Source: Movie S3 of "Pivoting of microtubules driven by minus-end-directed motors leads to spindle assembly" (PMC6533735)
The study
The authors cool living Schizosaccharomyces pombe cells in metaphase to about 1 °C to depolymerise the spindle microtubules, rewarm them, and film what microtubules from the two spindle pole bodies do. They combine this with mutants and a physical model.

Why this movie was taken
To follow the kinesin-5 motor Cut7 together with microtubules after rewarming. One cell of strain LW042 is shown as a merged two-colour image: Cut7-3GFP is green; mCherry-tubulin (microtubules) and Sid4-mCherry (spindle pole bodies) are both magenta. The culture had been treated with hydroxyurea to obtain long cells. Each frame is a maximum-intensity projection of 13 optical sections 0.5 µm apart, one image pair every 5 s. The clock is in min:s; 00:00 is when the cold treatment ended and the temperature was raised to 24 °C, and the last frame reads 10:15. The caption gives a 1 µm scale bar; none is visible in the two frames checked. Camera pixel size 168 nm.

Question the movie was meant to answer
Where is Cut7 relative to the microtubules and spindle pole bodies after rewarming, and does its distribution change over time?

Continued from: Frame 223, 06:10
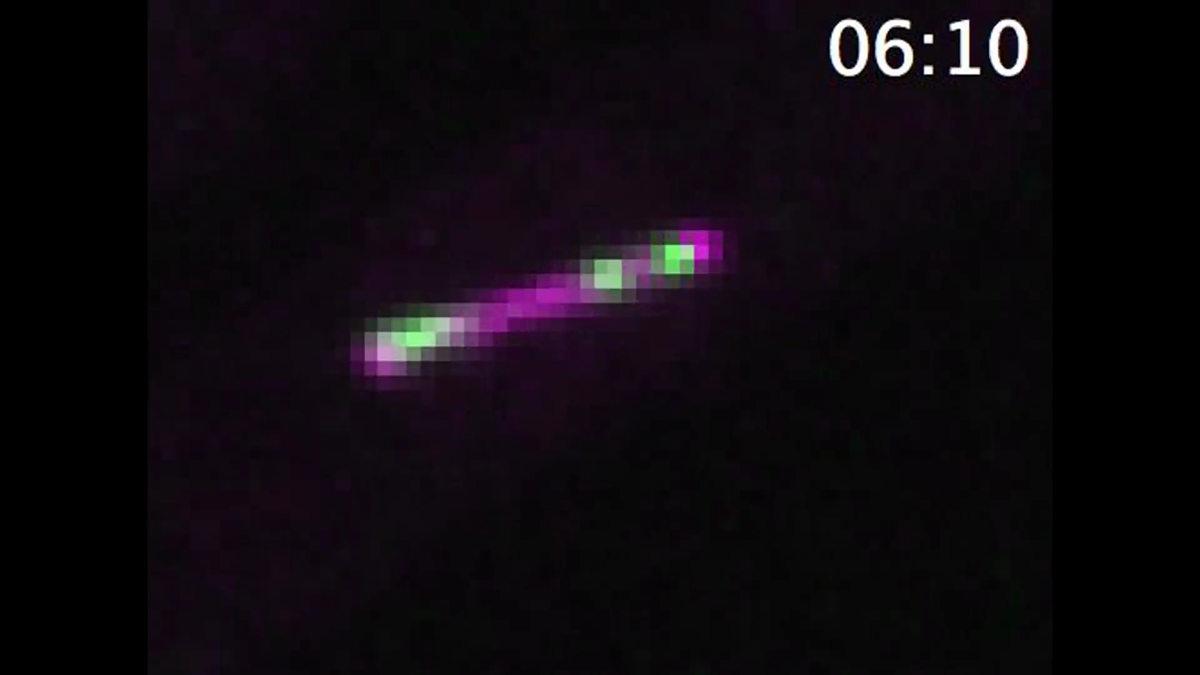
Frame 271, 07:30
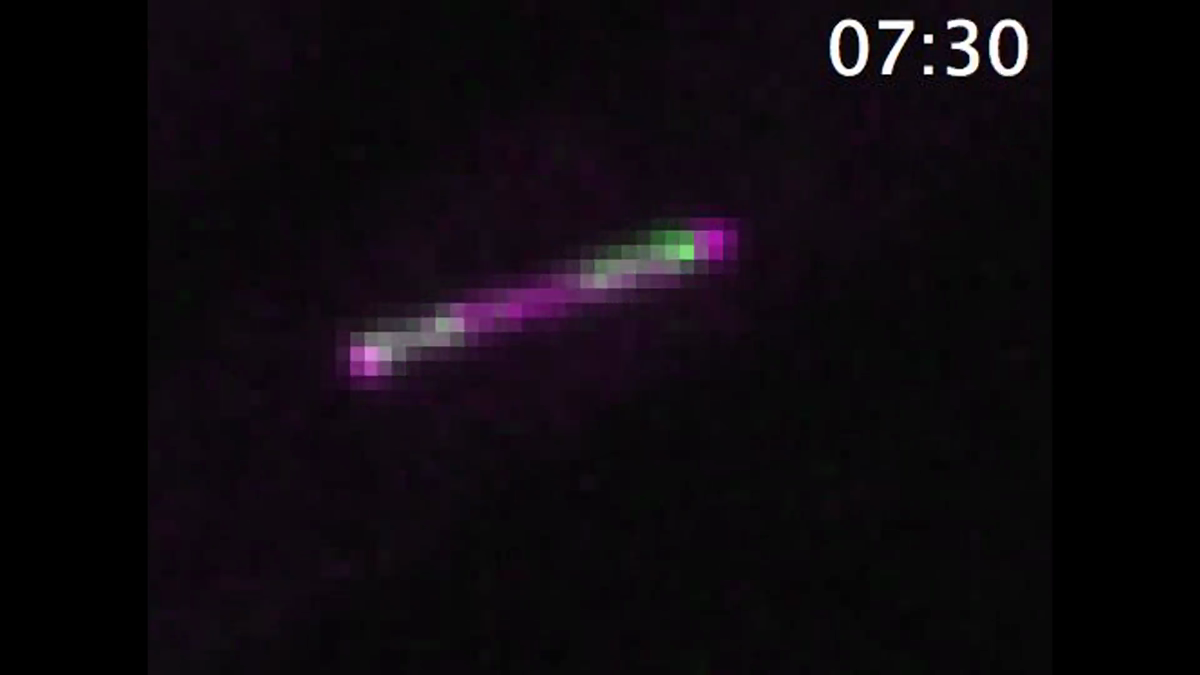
The spindle keeps elongating slowly while Cut7 redistributes within each half. The poles separate by roughly 0.3 µm, from about 4.0 to 4.3 µm, fairly evenly along a straight bundle with continuous tubulin. Sliding matched by plus-end growth still fits.

The two Cut7 foci that had split on one half-spindle persist until about 07:15, the inner one dimming but staying about 1.2 µm from its pole, then become a nearly continuous taper by 07:30. The other pool resolves into two foci around 06:30-06:35, blurs together, and separates again at 07:25-07:30, with its inner focus about 0.9-1.0 µm from the pole. Foci that come and go yet reappear in the same place suggest motors exchanging on microtubules at preferred sites more than fixed clusters; microtubule-end turnover could also contribute.

Cut7 fades somewhat more on the second half-spindle, so uniform bleaching alone is insufficient; unbinding or focus could explain the difference. Both halves still carry more Cut7 than the tubulin-rich centre, so elongation continues without visible midzone accumulation.

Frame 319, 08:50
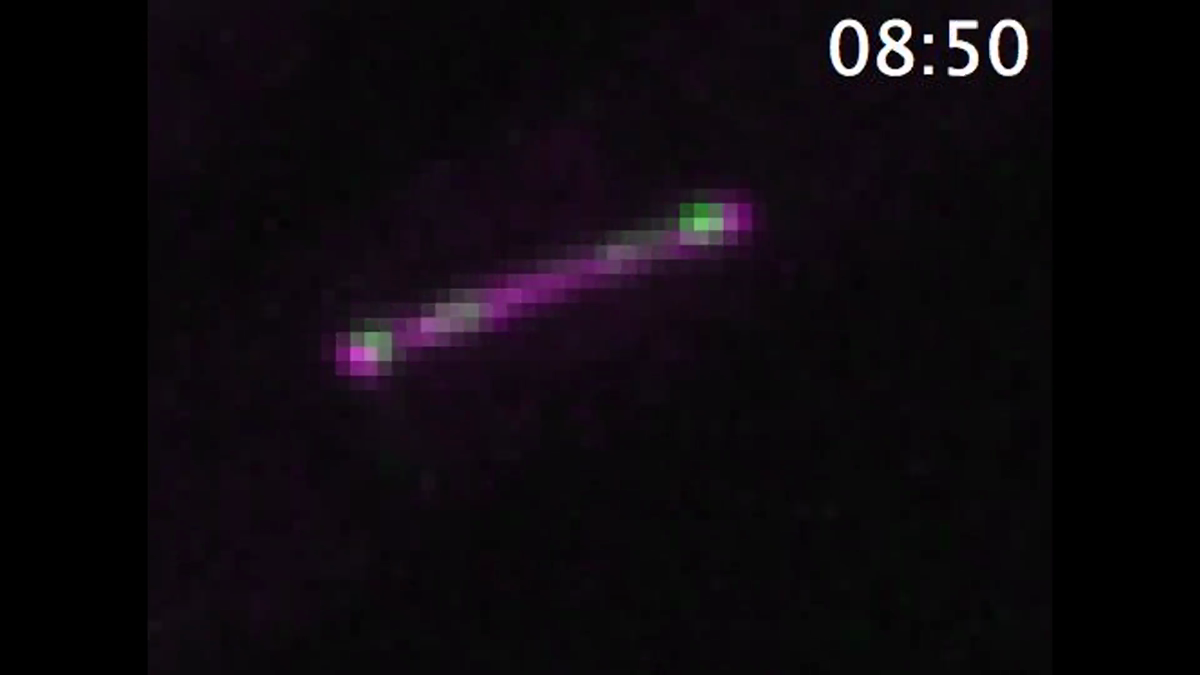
The spindle is still elongating while Cut7 separates into pole and inner pools on both half-spindles. The poles move apart by nearly 0.4 µm, to about 4.7 µm. At roughly 0.3 µm/min, this still fits slow sliding with plus-end growth, because the straight tubulin bundle stays continuous rather than thinning to a gap.

Cut7 thins between the pools from about 08:10 on one half-spindle, leaving a compact focus just inside Sid4 and an inner patch about 1.0-1.4 µm from the pole. On the other half, which had split earlier and then blurred into a taper, a compact pole focus remains and only a weak inner patch is emerging by 08:50, about 1.4 µm from the pole. The inner patches lie close to where the pools' inner parts already were, so local loss or redistribution explains the split better than long-distance walking. Their recurrence in similar places on both sides suggests preferred sites, such as clustered microtubule ends, overlap edges or kinetochores, none identifiable here. The midzone remains tubulin-rich and comparatively Cut7-poor.

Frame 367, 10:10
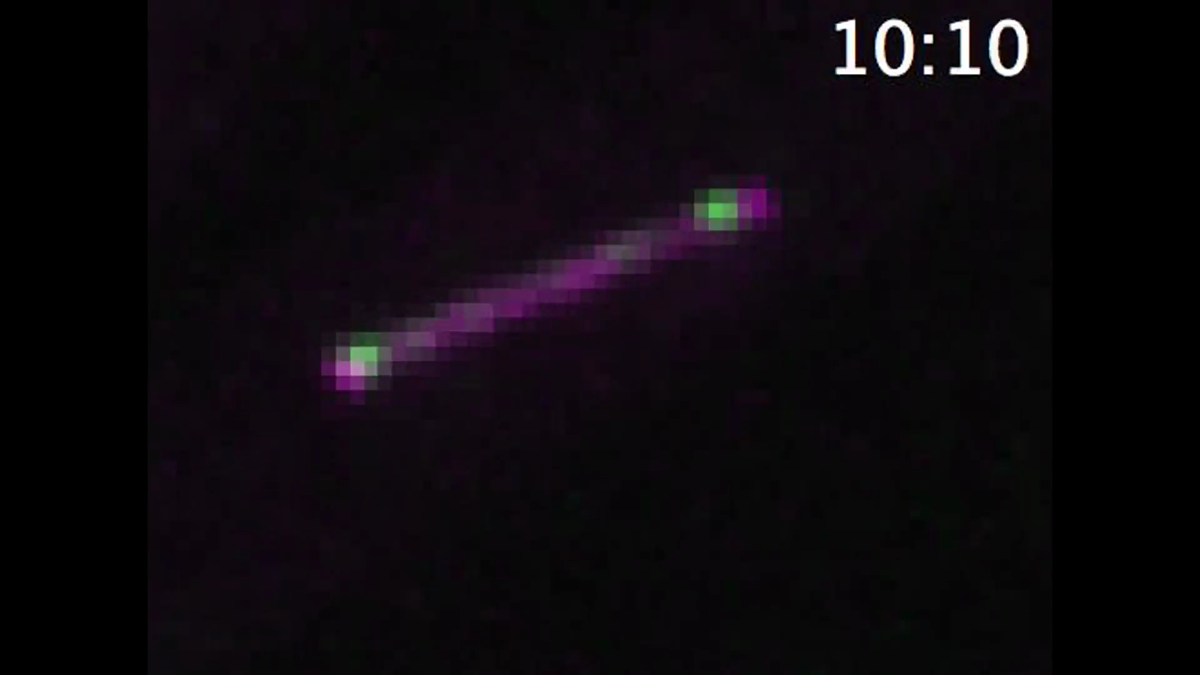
The spindle keeps elongating at its earlier pace while Cut7 becomes more sharply concentrated at the poles. The poles separate by about 0.45 µm, fairly steadily, to nearly 5.2 µm. That is close to 0.3 µm/min, the same as before, so nothing in the rate marks an entry into anaphase B, and unlabelled chromosomes leave the stage open. The straight, continuous tubulin bundle still implies plus-end growth alongside sliding. In other work, kinesin-6 Klp9 sets much of the anaphase B speed, and cells lacking it still elongate at 0.3-0.5 µm/min (PMC6391065), so speed alone cannot say which motor is acting here.

Cut7 keeps a compact focus just inside each Sid4 signal, while the inner signal weakens. One inner patch persists about 1.6 µm from its pole, while its counterpart weakens by 09:55 and spreads into a faint trail toward its pole. That asymmetry weakens my idea of matched, stable sites and fits local unbinding or minus-end-directed redistribution, though individual motors are unresolved. The midzone stays comparatively Cut7-poor even as the spindle lengthens.

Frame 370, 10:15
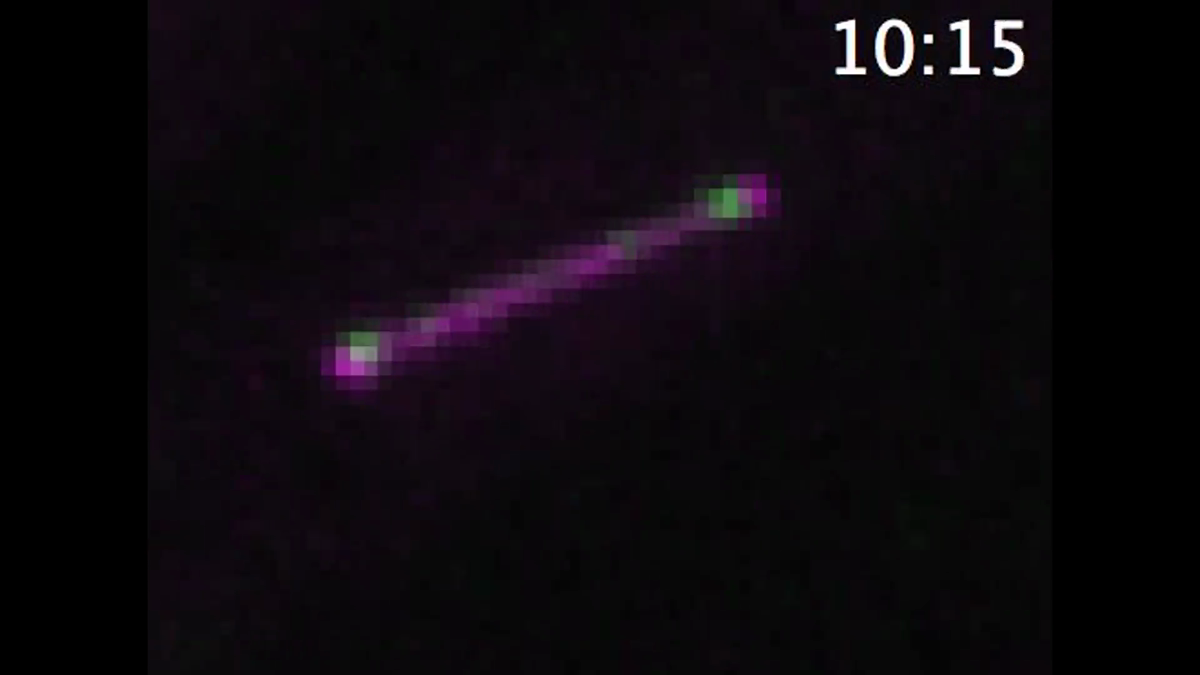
The spindle does not visibly change in these last five seconds. Pole separation stays near 5.2 µm, and at the recent 0.3 µm/min only about 0.025 µm of growth would be expected, far too little to resolve. Cut7's foci dim at both poles, and the inner patch on one half-spindle weakens in place. A single-frame change like this could be focus or motor exchange, so it does not show Cut7 leaving.

Over the movie, Cut7 gathers beside both poles within seconds of rewarming, before a bundle is evident, and stays there while the spindle more than doubles in length from about 2.2 µm. Its distribution does change: compact caps stretch along the bundle, then partly resolve into pole foci and fainter, shifting inner patches, with no lasting midzone focus. That fits retention near minus ends, probably by preferential binding or minus-end-directed movement, which this movie cannot separate. Sparse central Cut7 could still contribute to sliding.

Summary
In fission yeast, two spindle pole bodies nucleate microtubules into a closed nucleus. Cut7 can crosslink antiparallel microtubules and slide the poles apart. At 00:00 the cold had left two poles about 2.2 µm apart, with no bundle and at most one short stub. Cut7 gathered beside both poles by 00:05. A faint arch of tubulin appeared by 00:15, became continuous by 00:20 and straightened by about 00:35-00:40, probably as microtubules pivoted, met and were crosslinked. Stray projections, probably microtubules, left one pole until about 00:25 and the other from 00:30 to 01:20.

The spindle lengthened quickly at first, from 2.1 µm at 00:15 to 2.7 µm at 01:00, then almost steadily at about 0.27 µm/min while its tubulin stayed continuous, as expected for sliding matched by plus-end growth. It measured about 3.3 µm at 03:30, 4.3 µm at 07:30 and 5.2 µm at 10:15. No lasting pause or late acceleration marks a mitotic stage; in other work, metaphase spindles elongate little or not at all before a fast anaphase B (PMC6391065). Cut7 went from compact pools to pole foci with weak inner patches.

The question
The movie answers partly. Location is clear for this cell: Cut7 sits mostly on pole-proximal microtubules, just inside Sid4 at both ends (00:25, 03:30). Opposite inward displacements cannot come from a fixed colour offset. Its distribution does change: it accumulates from 00:05 to 00:25, appears briefly at the middle of the strand at 00:25-00:40, stretches progressively along each half from about 01:30 to 05:30, then splits, leaving pole foci plus faint inner patches at 10:15. No lasting midzone focus forms. The mechanism remains open, because minus-end-directed walking and preferential binding near minus ends would look alike, and microtubule polarity is inferred. Spindle Cut7 falls by more than half from 04:00 to 10:00 while tubulin falls by about a quarter, but bleaching, focus and clipped early brightness limit intensity comparisons.

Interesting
1. Inner Cut7 patches form about 1-1.6 µm from the poles (05:40-07:15, 08:50; faint at 10:15). They could mark kinetochores, microtubule ends or overlap edges. Their presence is fairly certain, their identity unknown. Adding a kinetochore marker or Ase1 in a third colour, with faster imaging, would test this.

2. The spindle more than doubles in length while its centre stays Cut7-poor. Central Cut7 is weak but stays above the nuclear haze, at about a fifth of the pole foci late on. Those sparse motors, or another slider such as Klp9, may provide the force; Klp9 normally reaches the midzone only in late mitosis (PMC6517423). The pattern is clear, the cause a guess. Comparing elongation after rewarming in *klp9Δ* cells and after acute Cut7 inactivation, with Ase1 marking overlaps, would separate these.

3. The nuclear haze of Cut7 at 00:00 falls by more than half by 01:00, mostly while Cut7 is loading onto the poles, and is almost gone by 03:30; tubulin haze falls more slowly. Assembly may draw down a limited soluble pool, so that bound Cut7 depends on supply. I am only moderately sure, because bleaching and focus also lower haze. Calibrated summed-intensity stacks, unilluminated controls and varied Cut7 dosage would test it.

